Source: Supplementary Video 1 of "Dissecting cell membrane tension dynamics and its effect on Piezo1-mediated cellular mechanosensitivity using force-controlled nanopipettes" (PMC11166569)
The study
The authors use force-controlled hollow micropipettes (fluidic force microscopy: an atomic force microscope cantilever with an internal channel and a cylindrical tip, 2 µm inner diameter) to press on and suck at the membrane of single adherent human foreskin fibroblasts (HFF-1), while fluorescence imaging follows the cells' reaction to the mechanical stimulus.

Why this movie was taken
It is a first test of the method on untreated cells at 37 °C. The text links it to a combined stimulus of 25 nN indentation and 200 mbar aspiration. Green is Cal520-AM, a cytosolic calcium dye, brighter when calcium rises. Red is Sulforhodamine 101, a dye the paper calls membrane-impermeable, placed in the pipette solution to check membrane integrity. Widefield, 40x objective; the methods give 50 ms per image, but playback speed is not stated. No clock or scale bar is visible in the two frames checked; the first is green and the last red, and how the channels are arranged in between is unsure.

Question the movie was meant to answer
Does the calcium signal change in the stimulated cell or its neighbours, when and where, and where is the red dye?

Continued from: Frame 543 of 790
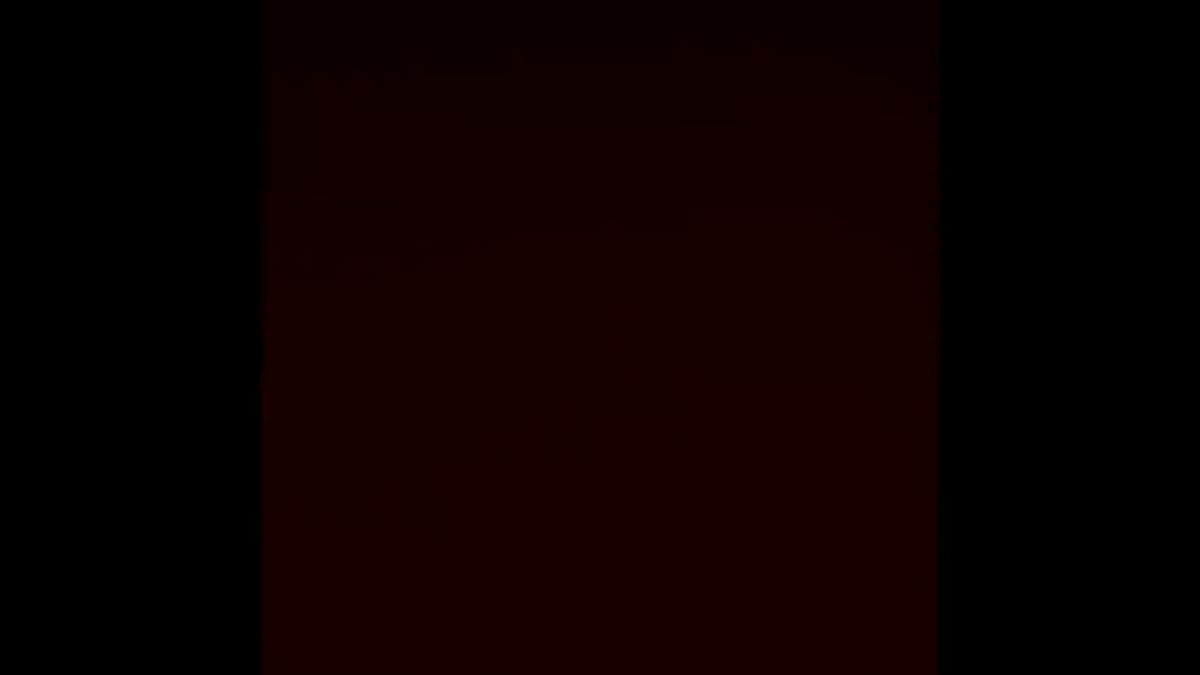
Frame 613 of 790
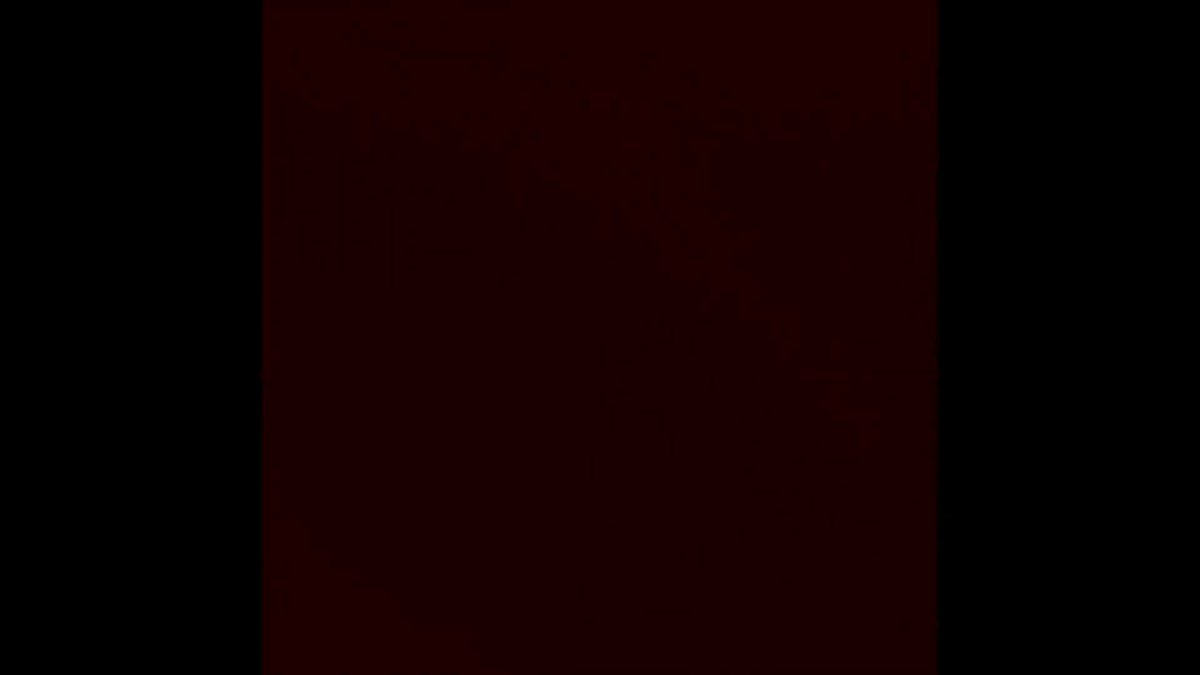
The fibroblasts show no recognisable Sulforhodamine 101 over this interval, but this stretch is a weak test of their membranes. After the channel switch the picture settles at a very low, nearly uniform level and then hardly changes from image to image, without even camera noise or the cantilever shadow. The compressed movie is therefore probably hiding faint structure as well as the true background. A strongly dye-filled cell body would probably still have shown, as would a bright jet; slight uptake would not.

The diagonal band at frame 613 appears abruptly along the edge of a smooth background gradient and follows no cell, so it is probably the compressed background beginning to be redrawn rather than dye entry.

No dye-filled tip is recognisable, as might be expected while dye stays inside the pipette, so the membrane's exposure to the dye is still unproven. Channel entry, store release and a small tear all remain open.

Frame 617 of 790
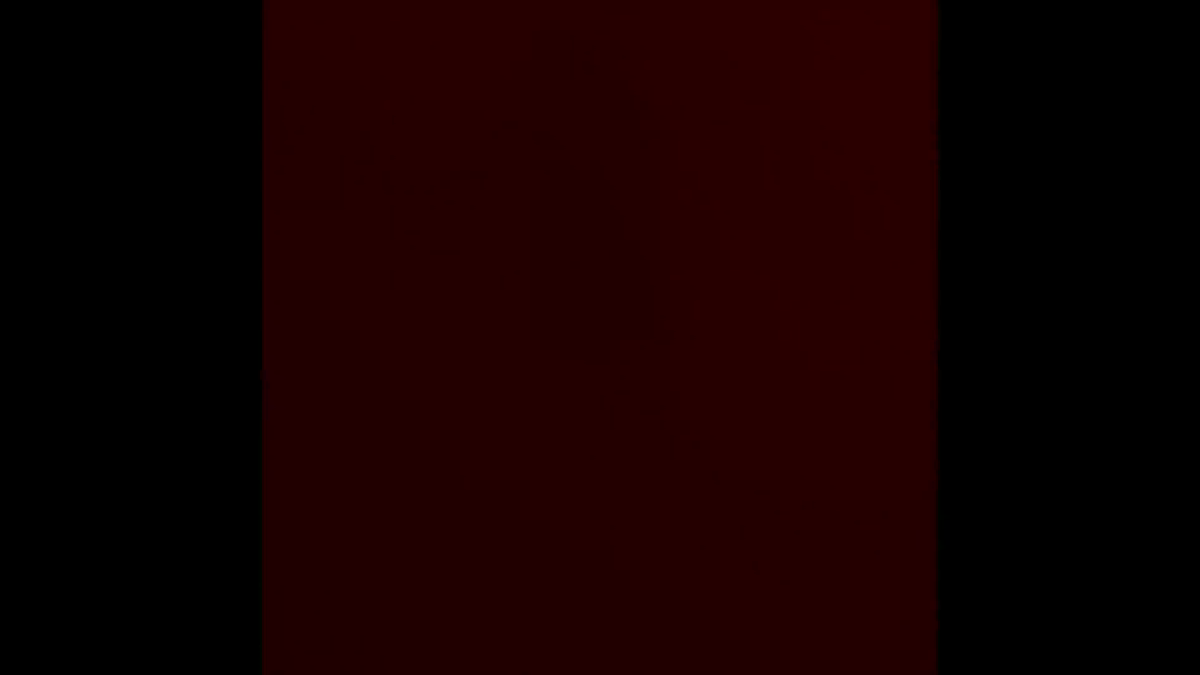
The fibroblasts still show no Sulforhodamine 101, and the haze that now appears across the field is probably not newly released dye. Within four frames the nearly even picture becomes a broad haze, strongest toward one corner and fading gradually away, with the cantilever's dark shadow inside it. It has no focal start and no cell outline. Dye entering through a tear should instead appear at the stimulated site and fill the slender cell's body.

A companion recording from the same study, less heavily compressed, shows the same kind of haze, brightest at the same corner and interrupted by the cantilever, from its very first Sulforhodamine 101 image, before any dye glow. The haze here is thus most likely a standing background, such as stray light or dim out-of-focus dye already in the bath, that the compressed movie has only now drawn. A real change in illumination or bath dye is less likely but cannot be excluded.

Membrane integrity remains unresolved, although faint structure is now becoming visible.

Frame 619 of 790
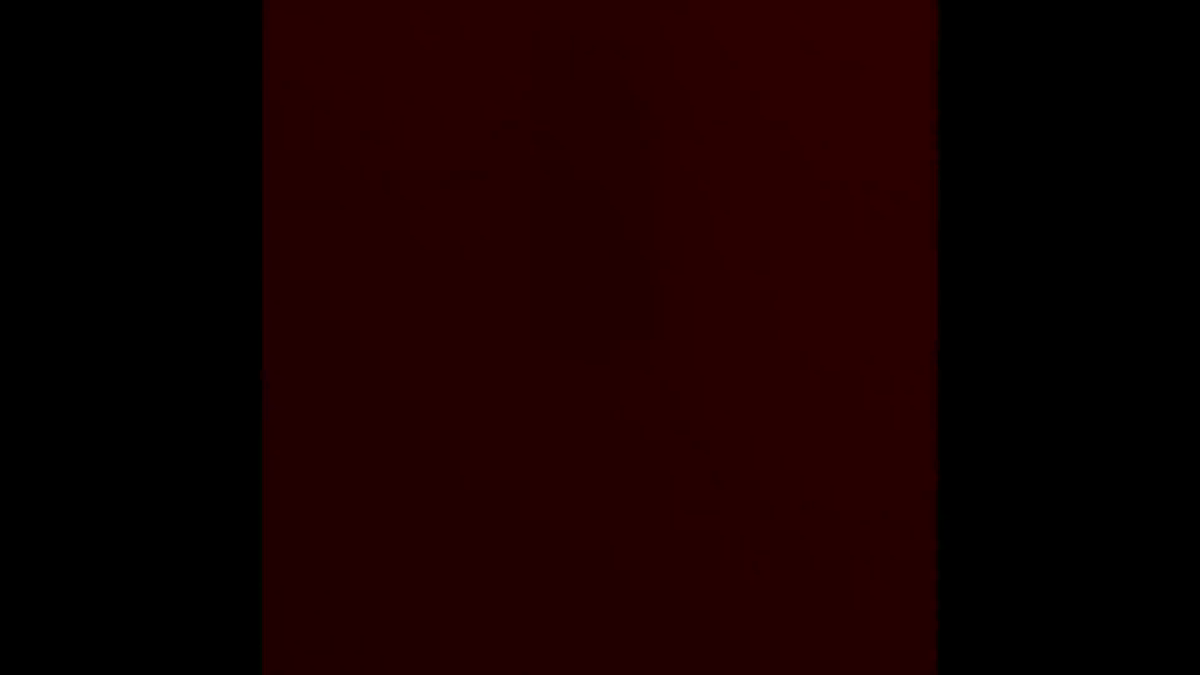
The slender fibroblast shows no sign of dye uptake as the Sulforhodamine 101 background comes fully into view. Over two frames the haze changes only slightly, its brightest zone reaching a little further in from the corner, and no cell outline, filled body or focal spot appears where a breached cell should show one. This last small change is more like the picture finishing its refresh than dye spreading.

The dark patch within the haze now has straight sides and a blunt end, in the same place and at about the same width as the shadow in the Cal520 images, so it is the cantilever still over the slender cell. It is darker than its surroundings, so the dye inside its channel is not glowing detectably, and no dye is visible leaving the tip.

Without visible dye at the stimulated patch, an unstained cell here cannot by itself prove that the membrane is intact.

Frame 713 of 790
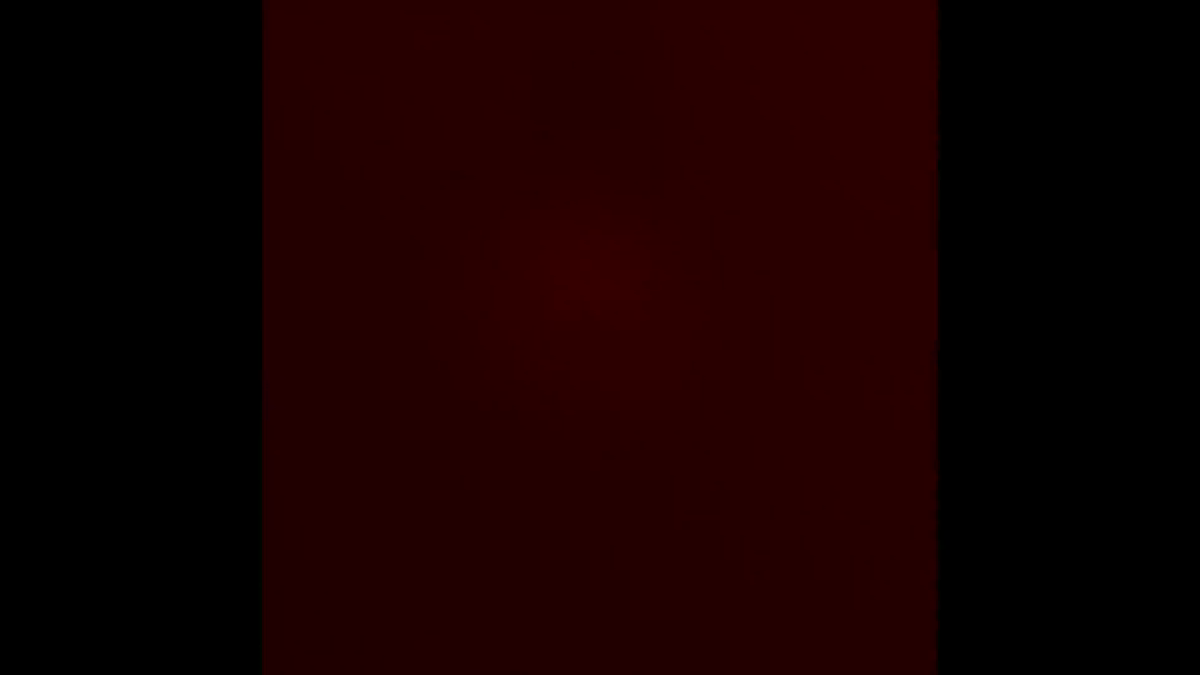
Sulforhodamine 101 is now escaping from the pipette at the place where the slender cell's calcium rise began. The background holds steady to about frame 689; a faint focal glow then appears near the cantilever's end at frames 691 to 693, centred within a few micrometres of the calcium starting site if the cantilever has its standard width, and it strengthens and widens quickly by frame 713. Its rounded, fuzzy edges and lack of a slender-cell outline favour extracellular dye over uptake. The glow also replaces the lower shadow, as dye between the cantilever and objective would.

The quiet stretch before the glow gives the clearest look at the cell: its body is no brighter than its surroundings. In a companion recording of a ruptured cell, the dye-filled body stands out by about a third above its surroundings. If these images follow the calcium response, that argues against a large breach.

Suction should draw medium into the pipette, so outflow suggests that suction has weakened or ended, the seal has broken, or pressure has reversed; the frames cannot choose. From here the cloud could hide slight uptake.

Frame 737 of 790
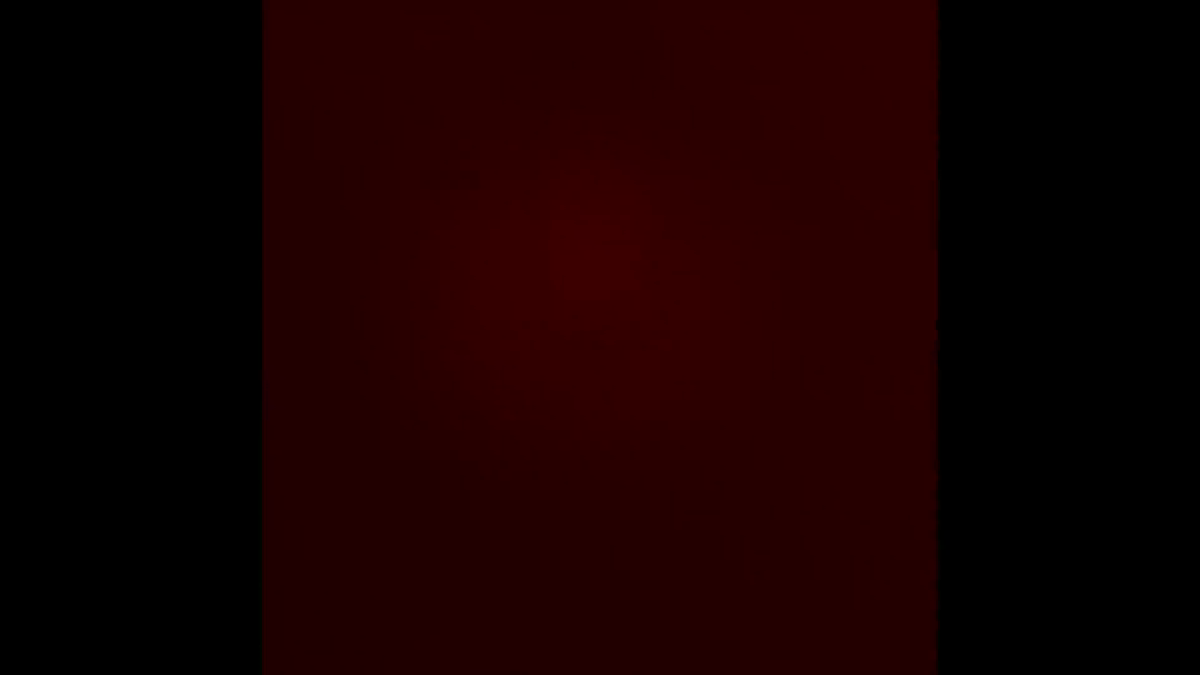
Sulforhodamine 101 is still building up around the end of the cantilever, because the pipette very probably keeps releasing it into the medium. From frame 713 to 737 the total glow grows nearly threefold, brightening at its centre while its visible edge widens by more than half. A single puff would dim at its centre as it diffused outward, so supply must be continuing. A dye-filled tip simply drifting further from focus should also spread and dim; a change in the cantilever's height remains possible.

The cloud stays rounded and grades smoothly into its surroundings, crossing where the slender fibroblast should end without tracing its body or long process. This still favours dye outside the cell. The remaining cantilever shadow fades as the glow reaches toward it, and the brightest patch now lies within the cantilever's own width. Dye beneath the cantilever, perhaps brightened by light reflected from its underside, would do that.

The brighter cloud makes it more plausible that dye reached the membrane, but also makes slight uptake harder to see, so a small breach is still not excluded.

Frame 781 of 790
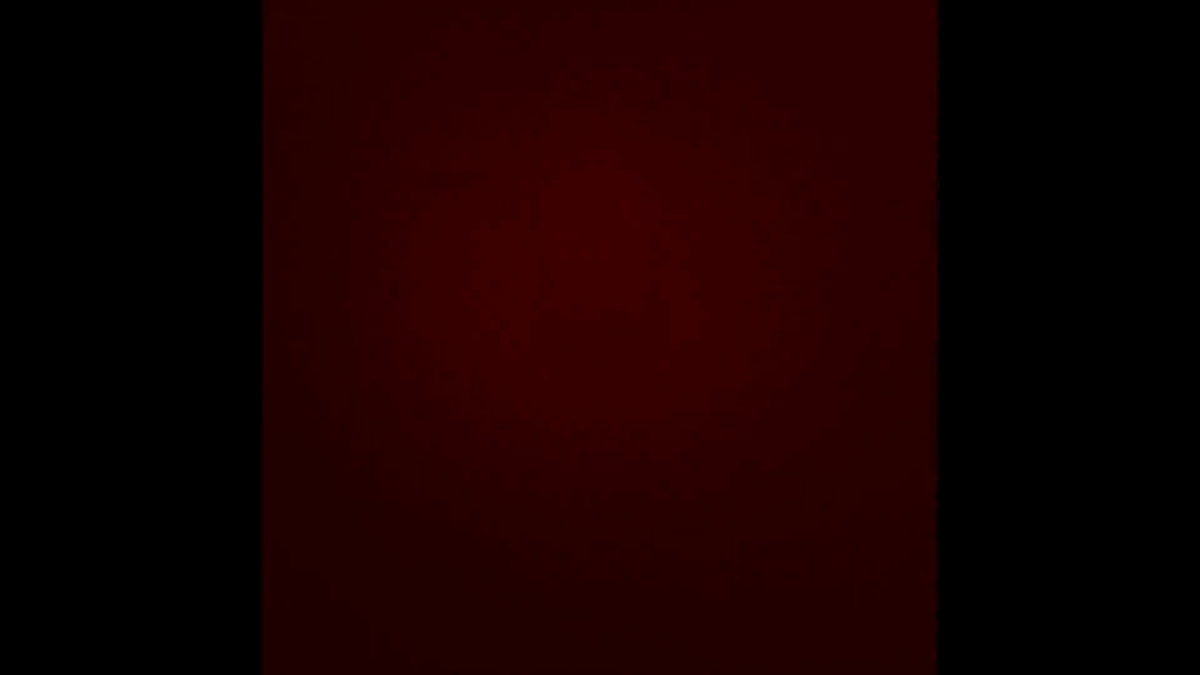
Sulforhodamine 101 is still accumulating in the medium around the cantilever end, at a nearly constant rate. The total glow about doubles from frame 737 to 781 while its centre brightens only slightly, so most of the added dye goes into the outward-creeping halo, whose area grows almost in proportion to time. In general, a steady leak from a small opening levels off near its source, because diffusion carries dye away about as fast as it arrives, while the outer cloud keeps spreading. That pattern fits continuing release much better than a single puff.

The bright core keeps within the cantilever's width, as it also does in a companion recording, so it probably marks dye beneath the cantilever rather than a fibroblast. No cell body or process emerges from the glow, so there is no visible sign of a large breach. The slightly dimmer patch beside the core is only about a compression step deep and cannot be read as a cell excluding dye.

With few frames left and the cloud uncleared, a small tear remains possible alongside channel entry or store release.

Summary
Fibroblasts hold cytosolic calcium far below the outside level, so a small opening or store release can signal quickly. In the Cal520 segment (frames 1 to about 541), three cells stayed at rest until frame 129. At frames 131 to 133 the slender cell, almost certainly the stimulated one, formed a calcium hot spot under the end of the cantilever. The signal filled most of its body by frame 169. The starting site peaked near frame 201 and the wide part near frame 287, while the thin ends kept filling. From about frame 300 the body dimmed steadily, with a brief faster fall near frames 503 to 509. It was still above rest at frame 541, which probably reflects pumping against residual supply.

At frame 543 the movie switched to Sulforhodamine 101. The picture barely updates until about frame 611, and the haze that then appears is probably a standing background drawn late by compression. A rounded glow began at the cantilever end at frames 691 to 693, close to the calcium starting site, and grew until the end, as dye released outside the cells. Times are given in frames because playback speed is unknown.

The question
Largely answered for calcium. It rises in the slender cell only: locally at frame 131, through the body by frame 201, with a peak near 287 and a slow decline from about 300. The broad cell and the one at the field's edge show no response. In the companion recording of a ruptured cell, by contrast, two neighbours light up well after the target. In other work, tears in keratocytes also recruit neighbours (PMC7029045).

Partly answered for the dye. It forms a cloud around the cantilever end, with no fibroblast outline. Before the cloud, the slender cell is no brighter than its surroundings, whereas the ruptured cell in the companion recording stands out by about a third. That argues against a large breach if the dye images follow the stimulus. They do not seem to be a simple replay: in the companion recordings the dye segments do not line up with the calcium onset, and the ruptured cell is already dye-filled at the first dye image. The moment of contact is not visible, and the cloud could hide slight uptake, so channel entry, store release and a small tear remain possible.

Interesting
1. Calcium spread from a focal start, weakening and blurring with distance. It reached each point's half-rise after a delay roughly proportional to distance. A simple model of diffusion with removal can reproduce this, but a slow relay of store release is not excluded. Confidence is moderate. Calcium-free medium, Piezo1 inhibition and ER depletion with thapsigargin would separate the sources.

2. The brightest region moved from the starting site to the wide part of the cell and stayed there as the signal fell. Thickness and dye content are the likeliest causes, but perinuclear store release or calcium entering the nucleus is possible. Confidence in the shift is high, in its cause low. Ratiometric imaging with nuclear- and ER-targeted indicators would test it.

3. Recovery was slow, without oscillation, and the thin process held its signal while the body dimmed. A brief faster fall near frame 505 was centred on the stimulated region. The body may be feeding the process, and the brief fall could mark a change at the tip or a small focus shift. Confidence is high for the pattern and low for its causes. Recording force and pressure alongside calcium would test the step; PMCA or SERCA inhibition would test the recovery.

4. Dye left the pipette within a few micrometres of the calcium starting site, if the cantilever has its standard width. This ties the hot spot to the tip. Outflow also suggests that suction was weak or over by then. Confidence is high for the place and low for the cause. Pressure-stamped dye images would settle it.

